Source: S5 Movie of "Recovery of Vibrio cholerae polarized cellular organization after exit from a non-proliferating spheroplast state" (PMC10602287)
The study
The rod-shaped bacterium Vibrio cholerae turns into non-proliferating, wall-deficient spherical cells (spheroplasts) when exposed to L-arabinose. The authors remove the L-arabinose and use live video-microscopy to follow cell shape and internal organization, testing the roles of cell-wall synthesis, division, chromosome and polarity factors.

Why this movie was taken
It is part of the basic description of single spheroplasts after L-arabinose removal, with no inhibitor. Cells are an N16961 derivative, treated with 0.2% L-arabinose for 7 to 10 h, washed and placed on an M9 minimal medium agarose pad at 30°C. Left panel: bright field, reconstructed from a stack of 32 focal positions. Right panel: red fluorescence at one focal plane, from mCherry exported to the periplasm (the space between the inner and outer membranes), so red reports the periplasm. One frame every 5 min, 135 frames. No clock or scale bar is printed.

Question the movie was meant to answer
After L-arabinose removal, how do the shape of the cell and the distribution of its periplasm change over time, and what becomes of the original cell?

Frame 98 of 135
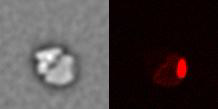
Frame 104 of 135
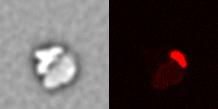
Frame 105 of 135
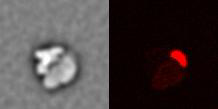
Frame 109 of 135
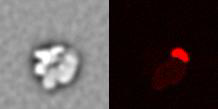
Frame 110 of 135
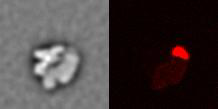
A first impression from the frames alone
Unequal fates: the mCherry-poor part makes narrow limbs, the pocket-bearing part stays broad. Frames: after the mCherry signals diverge, the old body grows several narrow limbs, while the capped cell stays much wider through 135. Both come from one spheroplast in the same medium. Inference: concentrating slack envelope in one product may let the other recover rod-like growth sooner, a kind of asymmetric clean-up. Differences in DNA content, wall remnants or age of surface could explain it equally well.

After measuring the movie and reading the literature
Unexpelled envelope pocket goes with a broad cell
In one recovering cholera cell that fails to throw off its bag of excess periplasm, the end beside the bag is wide at late times while the rest makes narrow rods, an outcome the source paper already describes; whether the bag causes it is untested.

A Vibrio cholerae spheroplast carries excess periplasm in a crescent on one side. Usually it engulfs and expels this pocket, then branches into rods. Here it does not. The reader saw narrow limbs on one part and a broad part keeping the pocket, and suggested an asymmetric clean-up.

What cannot be tested comes first. There is no wall or DNA label and no way to remove the pocket, and only one event has a periplasm marker, so cause is open.

The contrast itself is real in that one cell. Over frames 92-98 the old body's mCherry falls from 61.7 to 17.1 while the capped cell stays near 50-55. At frames 115-131 the capped cell is 15.5-17.7 px at its widest by the middle threshold, against a median of about 6 px for the limbs. But the old body narrows at frames 77-91, before the split. The capped part first widens, from 13.0 to 18.9 px over frames 77-91, so 'stays broad' is too simple. It also makes a narrow lower limb and is only 7-8 px wide at its far end.

Does width follow the pocket? From frame 115 on, width falls with distance from it in 10 of 10 measured frames (rho -0.45 to -0.85). At 104, 108 and 112 it does not (+0.49, +0.82, +0.06). A local effect is therefore possible but not established.

Other movies give mixed support. Both other failed or delayed engulfments have a broad part among rods: S4 still 13.6-15.3 px at its end, S6 shrinking from 17-18 to about 9-10 px as its bulge resolves. Their pockets are inferred from bright field. S1, S3 and S8, with the pocket expelled or not seen, end without a broad cell. Yet S1 takes about 210 min after release to narrow, and S3 about 90-120 min. The capped cell is watched only about 195 min after the split, so simple lag remains a serious rival; S4's longer persistence speaks against it.

The source paper already reports this outcome: 6% of 820 reversions fail or delay engulfment, with rods separating from the original cell, and Fig 1B and S2 Fig show the broad body among rods. Fig 3A shows a similar rod-like arm beside a broader end. What is left is a width measurement in one cell. Nothing here shows that the sibling benefits, so clean-up is unsupported. A fair test would follow many mCherry-labelled failures, measuring width by pocket distance before and after the pocket resolves, with a wall-synthesis label.

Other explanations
(1) Asymmetric clean-up helping the sibling. For: old body is rod-like first. Against: it narrows at frames 77-91, before the divergence at 93-98; n = 1. 0.05.
(2) Time lag only: the lobe is a later outgrowth and has not finished. For: the lobe appears at about frame 77, so only about 290 min remain. S1 still has 15.5 px at frame 80 and 13.7 at 90, reaching 10.6 by 102, about 210 min after its vesicle is separate (frame 60); S3 takes about 90-120 min from release (frame 74) to 9-10 px (92-98). The capped cell is followed only about 195 min after divergence. Against: S4's broad end lasts more than 400 min after its notch (frame 40 to 135). 0.3.
(3) Unequal DNA or wall remnants. Not testable here. 0.2 as cause.
(4) Overlap, defocus or thresholding artefact. Against: broad outline filled by diffuse red and present at three thresholds. 0.05.
Side point: old-body mCherry loss resembles S3, where diffuse red falls from 58.4 to 16.3 over frames 72-76 around vesicle release. Loss of periplasmic continuity is an inference; bleaching, leakage or draining are not separated.

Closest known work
Nearest opened: PMC10602287 (source). Same: broad pocket-bearing cell persists while rods separate (Fig 1B, S2 Fig, text). Left as new: only a width measurement in one cell and its timing against the mCherry split. PMC4401780 (opened): V. cholerae beta-lactam spheres have periplasm condensed in one compartment; the passages read do not follow product widths after recovery. PMC6463199 (opened): E. coli giant protoplasts regenerate by varied shapes, including several elongating poles; no periplasmic pocket followed. Refs 37, 38, 49, 56 of the source were not opened; known only as the source describes them. PMC6792439 (search abstract only): E. coli ageing by old-pole inheritance, a general analogy.

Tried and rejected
Tests run on revision: lobe width at three thresholds, width against pocket distance, and maximum width in all five other movies. The gradient test came out against the local reading at frames 104-112 and for it from 115 on. The control test was mixed: S1 and S3 also stay broad for a time after expelling the pocket. 'mCherry loss triggers narrowing' rejected on timing. 'Retaining a pocket permanently bars rod shape' not supported, since S6's broad part recovers, though its bulge seems to resolve first. Per-cell areas and growth rates were dropped because touching cells merge after frame 108. Total red not used: saturated pocket. Searches 23-25, 30-33, 35 and 41 found no closer paper on pocket inheritance and width.

